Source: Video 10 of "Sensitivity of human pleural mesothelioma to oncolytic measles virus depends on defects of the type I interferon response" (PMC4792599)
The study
The authors expose human pleural mesothelioma tumour cell lines and several healthy human primary cell types to the attenuated Schwarz vaccine strain of measles virus, and compare infection, viral replication and cell viability.

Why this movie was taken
It is one of the healthy-cell recordings. Primary human bronchial epithelial cells (CEB), seeded the day before in 24-well plates, were exposed to measles virus encoding eGFP at a multiplicity of infection of 1. Single panel: grey is transmitted light; green, where present, would report eGFP made from the virus in infected cells. Time-lapse, 10x objective. The printed clock runs from 00:00 to 003:00:00, read as 3 days; 289 frames fit one image every 15 min. No scale bar.

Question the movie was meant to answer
Do these cells become infected by the virus, and what happens to their number, shape and survival over the recording?

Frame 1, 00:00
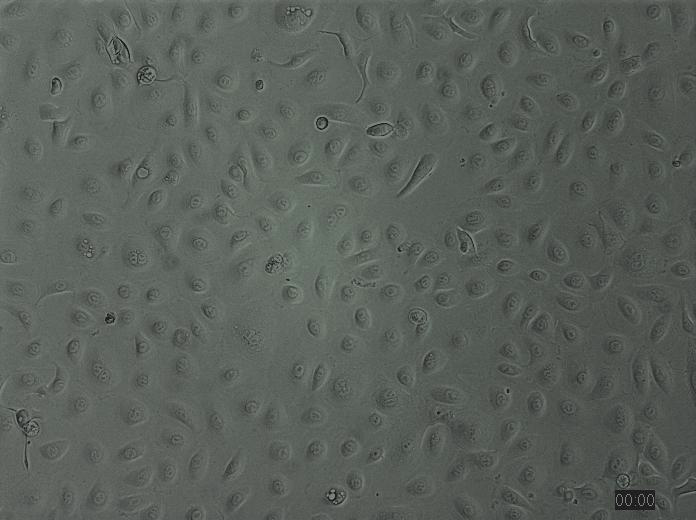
These are most likely primary human bronchial epithelial cells, although the file could instead show mesothelial cells. In the airway, basal-type cells like these attach to matrix, spread, migrate and divide to restore a sheet. The attenuated measles virus can enter through CD46, found on nearly all human nucleated cells, or through nectin-4 on some epithelia. Its H protein binds the receptor and its F protein fuses the membranes, then the viral polymerase copies and transcribes the RNA genome in the cytoplasm. eGFP therefore reports viral gene expression, not mere attachment. In other cells, H and F on an infected cell's surface fuse it with its neighbours into syncytia, while type I interferon can halt replication. The experiment asks which side prevails here.

For now the culture looks healthy and well attached: most cells are very thinly spread, with oval nuclei and clear nucleoli. The nuclei lie well apart and the thin outer margins cannot be made out, so neighbours may or may not touch, but the cells are far from packed and probably have room to divide. A few are spindle-shaped, rounded or heavily vacuolated, probably stressed or dying after plating. Some appear binucleate, but at time zero the virus can hardly have caused this. No cell shows eGFP above the diffuse background, as expected before viral protein has been made.

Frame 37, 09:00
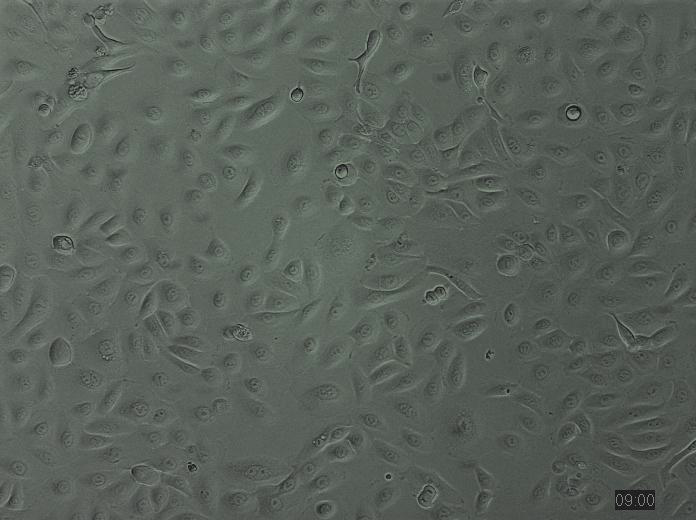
The epithelial cells are migrating and dividing, with no sign yet that the virus has taken hold. Cells crawl past one another, bunching in the centre and opening gaps elsewhere; most neighbours have changed since the start. This resembles the motile, basal-type state of airway cells after plating, with lamellipodia pulling on matrix while cell-cell junctions are still loose.

Division is under way within the first two hours. At upper left a cell round at 01:00 has split by 01:15, and another in the left part of the field is round at 01:30, two tight daughters at 01:45 and a pair of spread cells by 02:15. Large, smooth, rounded cells keep appearing at new sites afterwards, some with a central bar consistent with a metaphase plate. The culture was therefore already cycling when the recording began. The small, dark, rounded cells and the granular, vacuolated ones look more like dying cells, and some were present from the start.

No cell shows eGFP above the flickering background, and no syncytium is evident. At nine hours this cannot separate resistance from slow early viral transcription, since the reporter often needs longer to become visible in other cells.

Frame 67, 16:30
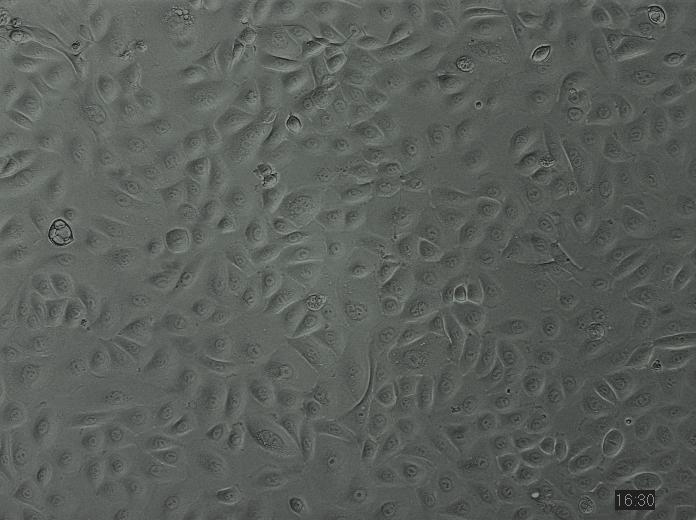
The epithelial cells keep dividing and redistributing, and infection is still not visible. Rounded cells and tight pairs appear at new sites throughout the interval, and few persist in place, as expected if mitosis lasts about an hour and the daughters then respread. Migrating cells have partly filled the open area left of centre, probably by Rac-driven lamellipodial crawling along with new daughters. The layer looks somewhat more crowded, but cells also cross the field edges, so this is not a growth measurement.

One cell at the left shows a slower, different fate: already abnormal at nine hours, it rounds up by about 12:45 and stays nearly still while its vacuoles become large and distinct. It is probably dying, perhaps through failed osmotic or endolysosomal control. Such cells remain scattered and were present at the start, so plating stress explains them at least as well as virus.

No cell is filled with eGFP, and no syncytium is clear. Entry without detectable expression, or a delayed start, remains possible.

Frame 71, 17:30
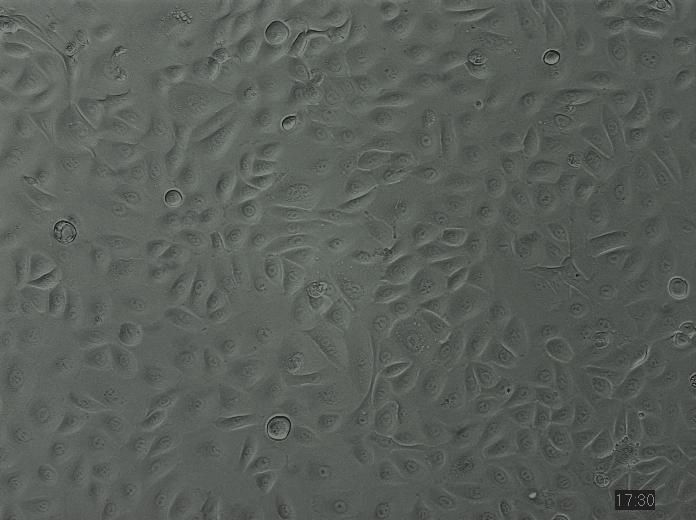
The epithelial cells are still cycling, and one division can now be followed almost to completion. A rounded cell to the right of the vacuolated cell at the left, with a central bar consistent with a metaphase plate, has become two separate daughters by 16:45. Anaphase and furrowing therefore fit within about 15 minutes, probably driven by cohesin cleavage and then a RhoA-controlled actomyosin ring. The daughters flatten from 17:00 and have largely respread by 17:30, as their matrix adhesions presumably rebuild.

Other cells seem to be starting the same cycle. A large, spread cell low in the centre retracts and becomes smoothly round by 17:00 to 17:15, and another rounds up near the new daughters by 17:30. Cortical tension and adhesion disassembly probably drive this, but their division is not yet visible, so early death remains possible.

The vacuolated cell stays put without dividing, supporting a separate, degenerative fate. No cell shows eGFP and no syncytium is clear, so any undetected infection has not visibly stopped division.

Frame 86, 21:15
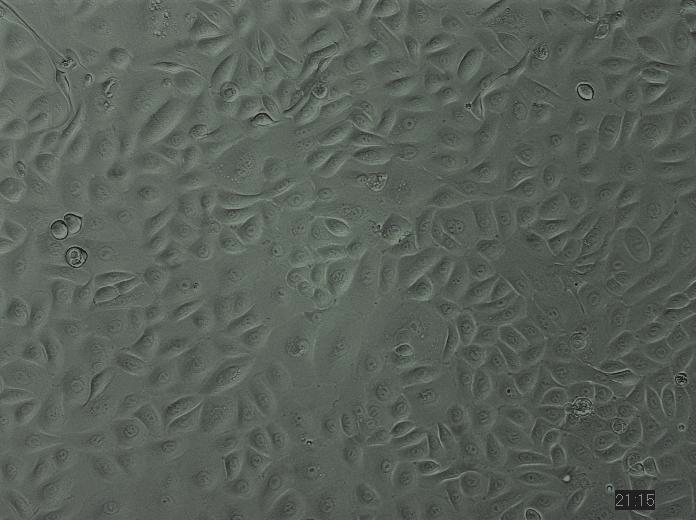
The epithelial cells keep completing division, and both rounded cells left unresolved at 17:30 prove mitotic rather than dying. The one low in the centre is furrowing by 18:00, when the one right of the vacuolated cell is already a pair; both sets of daughters have respread by 18:45. Just above the vacuolated cell, a large spread cell domes up from 19:30, is round by 20:30 and is two daughters by 21:15. Retraction from the matrix thus takes about an hour, probably through adhesion disassembly and cortical actomyosin tension, and separation follows within 45 minutes.

Rounding alone does not prove division. The vacuolated cell rearranges its vacuoles without dividing and, from about 19:15, drifts downward by roughly its own diameter together with the dividing cell above it, so its neighbours are probably carrying it. A small, refractile cell at upper right stays round throughout, probably dying or loosely attached.

The layer looks more crowded. The stronger haze at 21:15 ignores cell borders, so it is probably background, not eGFP. No syncytium is clear; infection remains undetected after 21 hours, though low or late viral expression is still possible.

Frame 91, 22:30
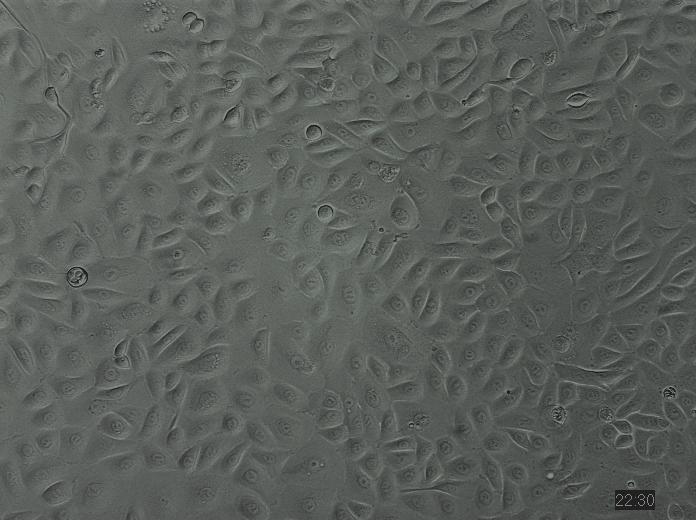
The epithelial cells are dividing in several places at once, and newborn cells quickly rejoin the layer. The daughters above the vacuolated cell start flattening by 21:30 and are thinly spread by 22:00, probably through Rac-driven protrusion and new integrin adhesions as mitotic cortical tension falls. Near the left edge, a domed cell is round by 21:45, a pair by 22:00, and its daughters are elongating by 22:30. Further pairs appear by 22:15 right of centre and at lower right, each where a single round cell sat 15 minutes earlier. Two rounded cells in the centre at 22:30 remain unresolved.

The refractile cell at upper right, round until about 22:15, now has drawn-out tips, so loose attachment fits better than the death I suggested. The vacuolated cell stays round and undivided.

The haze of 21:15 fades by 21:30, confirming background rather than eGFP. No cell shows the reporter and no syncytium is clear; undetected infection remains possible, but proliferation clearly continues.

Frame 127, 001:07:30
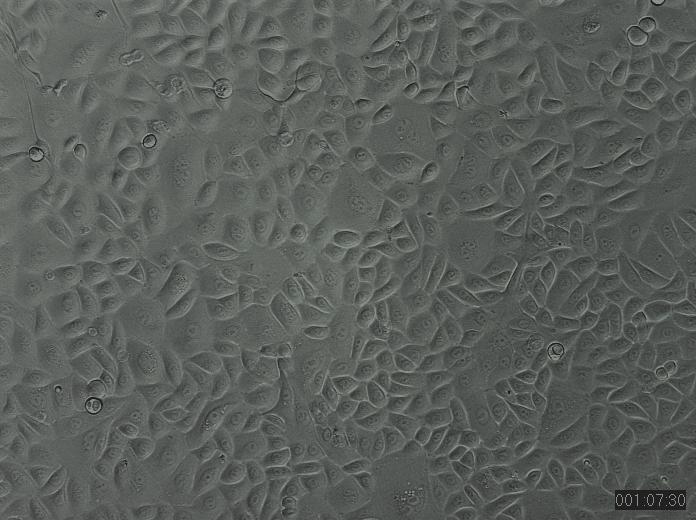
The epithelial cells keep proliferating and are packing into a more compact sheet. By 31.5 hours, patches at centre and lower right hold small, polygonal cells with closely apposed borders, where larger or elongated cells lay before. Division makes smaller cells, while crowding and maturing E-cadherin junctions probably limit their spreading. Some large, flat cells with granular perinuclear areas remain between them, perhaps ageing cells that have left the cycle. At midnight, upper left of centre, two touching cells are round beside fresh daughters; both are pairs by 00:30 and their four daughters are spreading by 01:30, so local bursts of division build such patches.

The sheet also shears. The vacuolated cell, still round and undivided, drifts steadily several cell lengths downward, while cells elsewhere move in other directions. Near the upper right corner, one large cell rounds up at about 03:00 and is still single and round at 07:30, far too long for ordinary mitosis here. The small refractile cell touching it moves away from about 06:00, and a neighbour then rounds up in its place, so two touching round cells need not be sisters.

No cell shows eGFP and no fusion is seen. A susceptible culture in the same study glows from about 12 hours, which weakens the delayed-start explanation without excluding silent or very rare infection.

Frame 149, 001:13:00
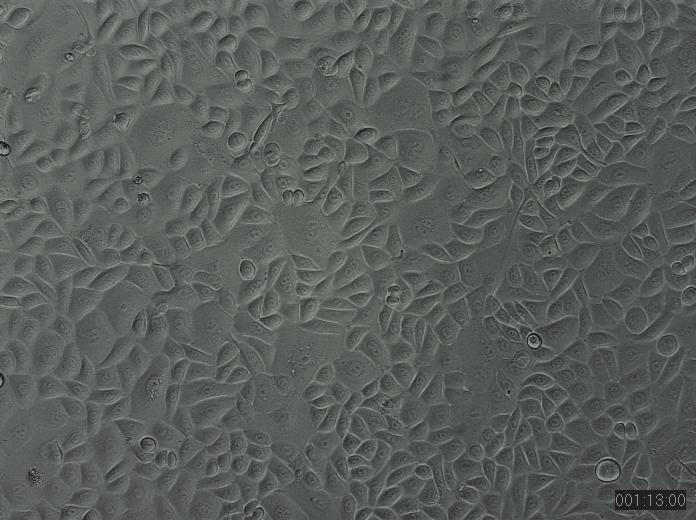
The epithelial cells are still dividing at 37 hours, and the crowded layer remains fluid rather than locked in place. To the right of the vacuolated cell, a rounded pair present at 11:15 has respread by 12:00. Another pair, at 08:30, flattens by 09:15. At 13:00 there are several rounded pairs and some large single rounded cells, which probably include mitoses. Compact patches of small cells persist beside broad, flat cells, so proliferative and possibly cycle-exited cells still coexist.

The vacuolated cell, carried downward earlier, now moves left to the field edge while a refractile cell at right shifts only slightly. Such uneven flow suggests that junctions still remodel and crawling forces are coordinated locally. A small, dark body in the left half travels the opposite way and has a granular companion by 13:00; these are probably remains of dead cells lying on the layer.

This scattered loss does not spread between neighbours as viral killing might. No cell shows eGFP and no fusion is seen.

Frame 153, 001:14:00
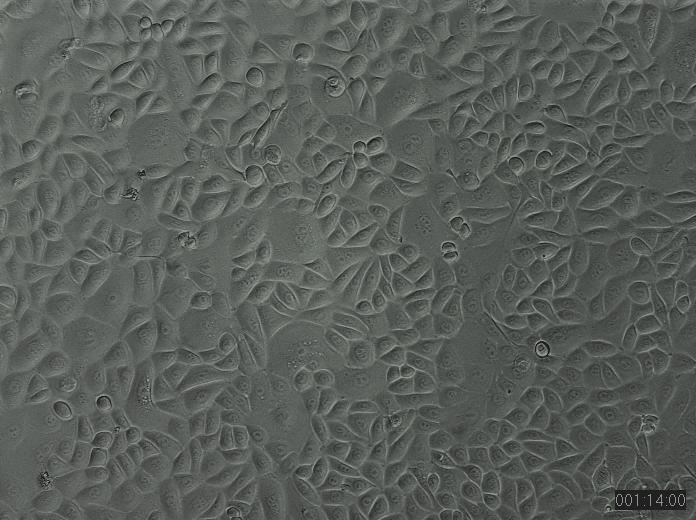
The epithelial cells are still dividing briskly at 38 hours, and some briefly look sick as they finish. Left of centre, a round cell at 13:00 is a pair by 13:15, a knobbly, granular mass at 13:30, and two flattening cells by 14:00. Another, above and to its left, goes from smooth and round at 13:45 to similarly knobbly at 14:00. This is probably blebbing at mitotic exit, when actomyosin pressure pushes out membrane where the cortex is weak, until the cortex and adhesions rebuild. Some granular cells I called dying in single frames may therefore have been dividing; those that stay granular and round, as two do near upper centre, remain better candidates.

The unusually large round cell at lower right also divides by 13:15, confirming one suspected mitosis. Its size suggests polyploidy, but that is a guess.

The vacuolated cell has left view. No cell shows eGFP and no fusion is evident, so proliferation continues without visible infection.

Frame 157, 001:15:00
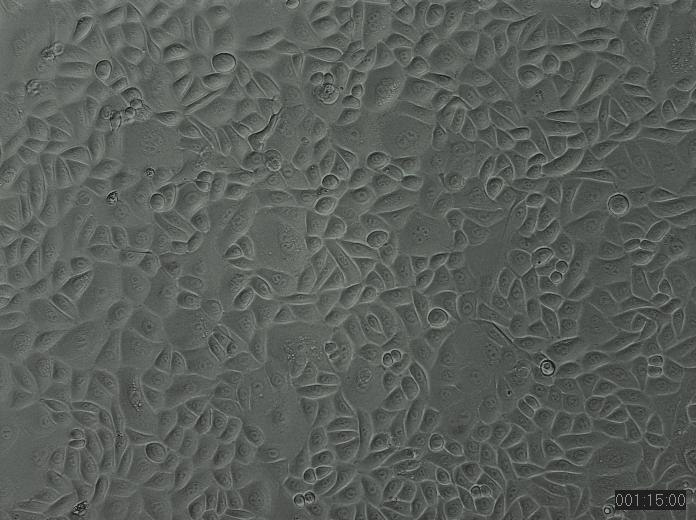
The epithelial cells keep dividing at 39 hours, even in direct contact with a cell that looks sick. Near upper centre, one granular round cell stays unchanged while two neighbours touching it complete division: both are round by 14:30 and pairs by 14:45. The right-hand neighbour was still spread at 14:00, so rounding can take about 30 minutes, faster than the hour I gave from one larger cell. Whatever ails the granular cell is not visibly passed on by contact, as fusion or spreading infection would be; failed division or stress-related degeneration are guesses. The second granular cell, below and to its left, also stays round.

The knobbly cell left of centre resolves into two smooth, flattening cells by 14:30, supporting transient blebbing at mitotic exit. The broad, granular cell in the centre stays flat while its neighbours rearrange, consistent with cell-cycle exit.

No cell shows eGFP and no new syncytium is evident, so proliferation continues without detectable viral expression.

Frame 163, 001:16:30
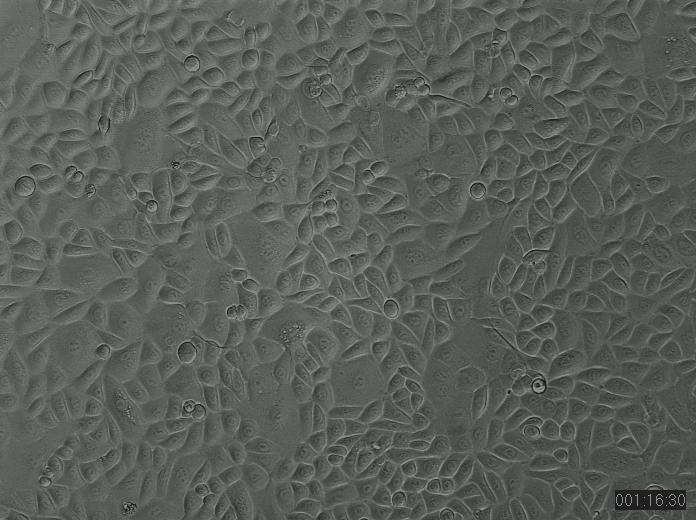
The epithelial cells are still dividing quickly at 40.5 hours, and clusters of small cells can again be seen forming. In the centre, two touching round cells at 15:45 are both pairs by 16:00. Their four daughters remain packed together at 16:30, showing how local proliferation can build the compact patches. The mothers may be sisters still in step with each other, but that is a guess. Below and to their left, another round cell at 16:00 is two cells by 16:15.

A large cell just right of the granular flat cell near upper centre behaves differently. Round with a bright central bar at 16:00, it becomes three or four smooth lobes at 16:15. By 16:30 parts of it are flattening beside a granular piece, while the smooth round pair next to it comes from a neighbour that rounded up at 16:15 and divided. Flattening favours a division with vigorous blebbing, perhaps a multipolar one, over fragmentation on dying, though a dying piece is possible.

The persistently granular round cell at upper centre is still undivided among dividing neighbours. No cell shows eGFP and no new fusion is evident, so productive infection remains undetected while proliferation continues.

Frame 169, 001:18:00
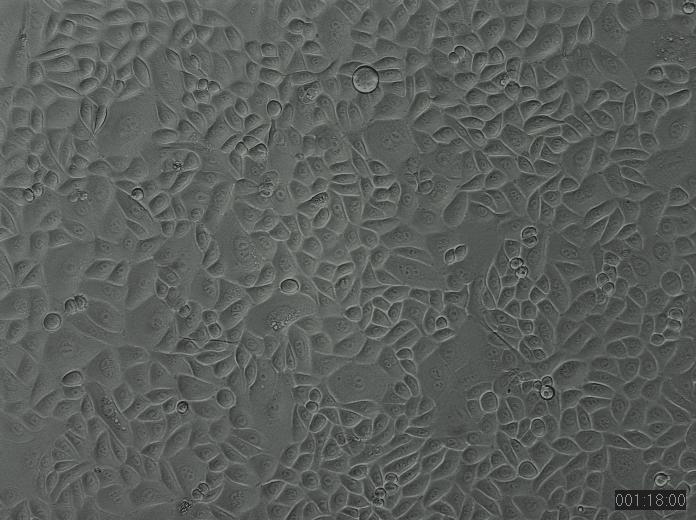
The epithelial cells keep dividing, and one large cell I had grouped with the probable cycle-exited ones now behaves as if it has entered mitosis. The broad granular cell near upper centre domes up, is fully round by 17:00 and is still undivided at 18:00. In a polyploid cell, slow chromosome alignment could keep the spindle checkpoint active, though this is a guess and detachment or death remains possible. The similar flat cell in the centre stays spread.

Its lobed neighbour has flattened into spread cells by 16:45, so it was leaving mitosis rather than fragmenting, although I cannot count its daughters. Near the left edge, a large round cell divides between 16:45 and 17:15. Beside a small dark granular body, another is round at 17:00, a pair at 17:15 and respread by 17:45, so contact with probable cell remains does not prevent division.

No cell shows eGFP above the diffuse, fluctuating background, and no fusion is evident at 42 hours.

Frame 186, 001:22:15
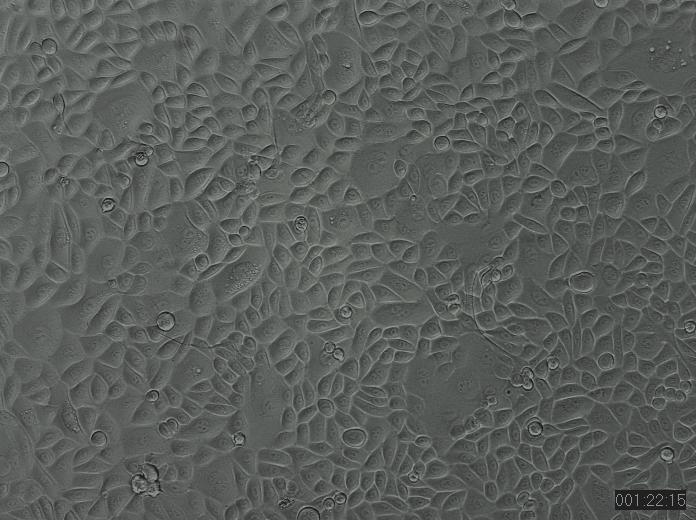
The epithelial cells continue dividing at 46 hours, alongside a few round cells that are clearly not in mitosis. The large cell near upper centre stays fully round for about 75 minutes, elongates at 18:15, is cleaved into two large lobes by 18:30, and both daughters have flattened by 19:00. It therefore completes a two-way division after a delay, which fits a big, perhaps polyploid cell that needs longer to align its chromosomes. The smaller round body touching the daughters is probably a neighbour that rounds up and divides beside them. A broad, flat, granular cell was thus not permanently out of cycle. Near the upper right, another large round cell at 20:00 is a pair by 20:45. In contrast, small refractile cells left of centre and at lower right stay single and round for over four hours, drifting with the layer. Failed adhesion or slow death fits better than normal mitosis.

At lower left, a very large domed cell at 21:30 is round by 21:45 and splits into three lobes by 22:15. Division into three, blebbing at mitotic exit or death could explain this.

The broad, thin area right of centre may hold several nuclei, but its borders are faint. It does not visibly absorb neighbours, and no cell shows eGFP, so viral syncytium formation remains unsupported.

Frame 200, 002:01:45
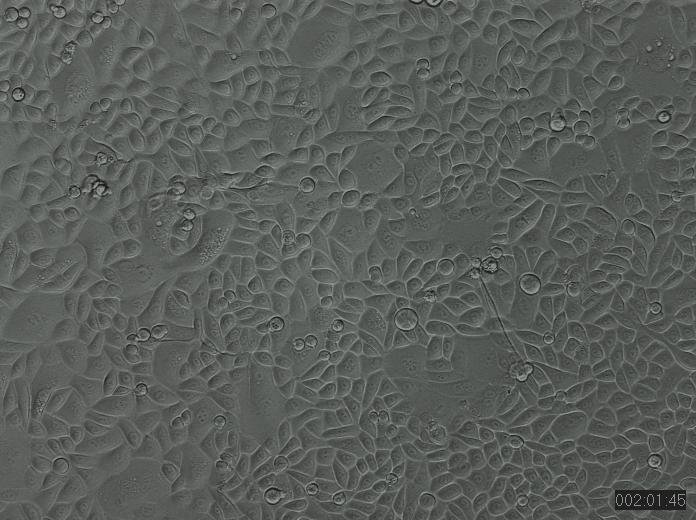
The epithelial cells keep dividing at almost 50 hours, and some very large ones now appear to divide into more than two. The three-lobed cell at lower left keeps its lobes at 22:30 and flattens by 22:45 to 23:00 into two or three spread cells, so it was dividing, not dying. Left of centre, another large cell is round at 00:00 and a tight cluster of three smooth lobes by 00:30. Polyploid cells often carry extra centrosomes, so multipolar spindles and several furrows probably explain this, as I suggested for an earlier lobed cell. Such divisions missegregate chromosomes: this second cluster is granular and knobbly at 01:15 and still so at 01:45, so its daughters may be dying, although prolonged blebbing is possible.

Beside the broad granular cell, a smaller cell round at 00:00 splits in two by 00:15; the third round body next to the daughters at 00:30 is a neighbour that has rounded up, so this division looks ordinary. Two large round cells, right of centre, remain unresolved.

Small cells bordering the broad, thin area keep distinct outlines, weakening syncytium formation. No cell shows eGFP, so these scattered abnormalities need no viral explanation.

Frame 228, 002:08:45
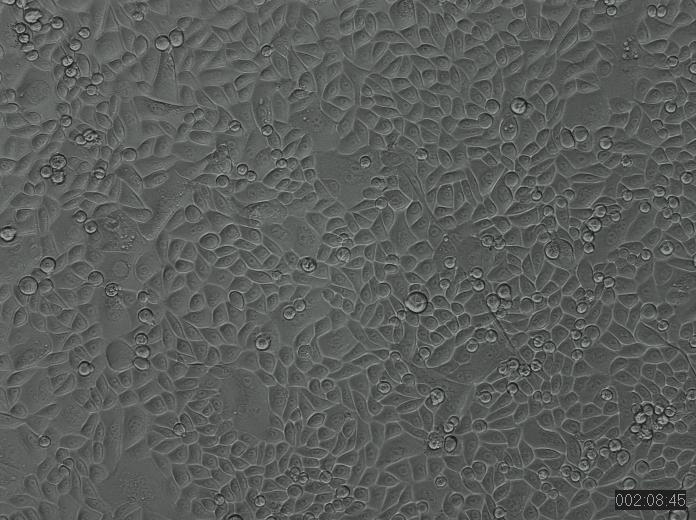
The epithelial cells have nearly filled the available surface, and some daughters can now be seen to stay on top of the sheet instead of rejoining it. At left, a large round cell with a metaphase-like bar at 04:00 is two cells at 04:15, yet both are still strongly round at 06:15, two hours later, where earlier daughters respread within an hour. From about 03:00 such round, refractile cells become far more numerous, gathering in chains and clusters at upper left and right, with one group at lower right growing from about 05:15. Crowding probably leaves little matrix for integrin adhesion; extrusion of live or dying cells could add to these groups. The granular cluster at left persists as about three round cells, so failed respreading fits it too.

Near the upper left corner, a broad, granular flat cell rounds up by 05:45, shows a bar by 06:15 and makes two unequal lobes at 07:00. By 08:45 only one broad, flat cell is visible there. Failed cytokinesis would rebuild a large polyploid cell in this way, though a daughter may be hidden.

Small cells encroach on the broad, thin area right of centre, opposite to an expanding syncytium. No cell shows eGFP, so crowding explains the rounding better than viral killing, though viability is untested.

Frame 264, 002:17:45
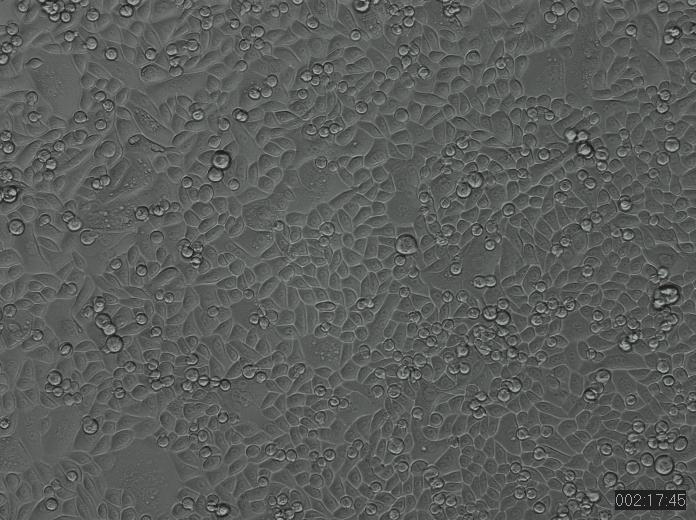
The epithelial cells now form a nearly continuous, tightly packed sheet, and much of the new growth stays as round cells on top. These cells spread from local clusters to almost the whole field, while the small polygonal cells beneath keep clear borders. The sheet is therefore not coming apart as they accumulate. Occupied matrix and mature junctions probably block respreading, although extrusion could add cells too.

Many round cells are not in ordinary mitosis. The large one right of centre stays single for all nine hours, drifting slowly, so arrested mitosis or weak attachment fits better. At left, a round pair seen from 11:45 still has not respread. The granular trio tightens into an irregular, dark clump at the left edge, probably dying. To its right, a large domed cell becomes strongly round by 17:45; division or detachment is unresolved.

The broad granular cell at left remains flat beneath passing round cells, consistent with cell-cycle exit. No cell shows eGFP and no syncytium is clear at almost 66 hours, so crowding still explains the rounding better than infection.

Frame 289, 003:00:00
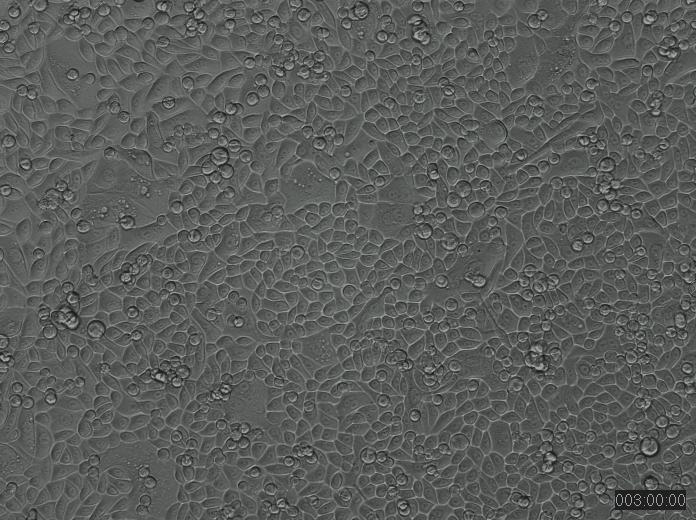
The epithelial cells end the three days as an intact, densely packed sheet, and the main change is that round cells on top gather into tight clumps. In the right half, a group of about four round cells forms by 21:00 and has loosened by the end, while one below it becomes compact and rough by 23:00. Weak matrix attachment and cadherin adhesion probably let these cells aggregate as the sheet shifts; the rougher clumps may contain dying cells.

The strongly rounded large cell at left keeps its size and outline to the end and does not visibly divide. Smaller round cells collect against it by 19:45 and form a lasting rosette, so this clump grows by gathering neighbours; arrest in mitosis or weak attachment could keep the large cell round. Small polygonal cells press around the remaining flat cells, which do not expand. A central area that held about 20 cells at the start now holds more than 100.

At 72 hours, no cell shows eGFP and no syncytium is clear. A companion recording in the same format shows isolated glowing cells, so a bright infected cell would probably have been seen here. Proliferation therefore prevailed without detectable viral expression. Blocked entry and interferon-restricted replication remain possible explanations; without an uninfected comparison or viability stain, a subtle viral effect cannot be excluded.

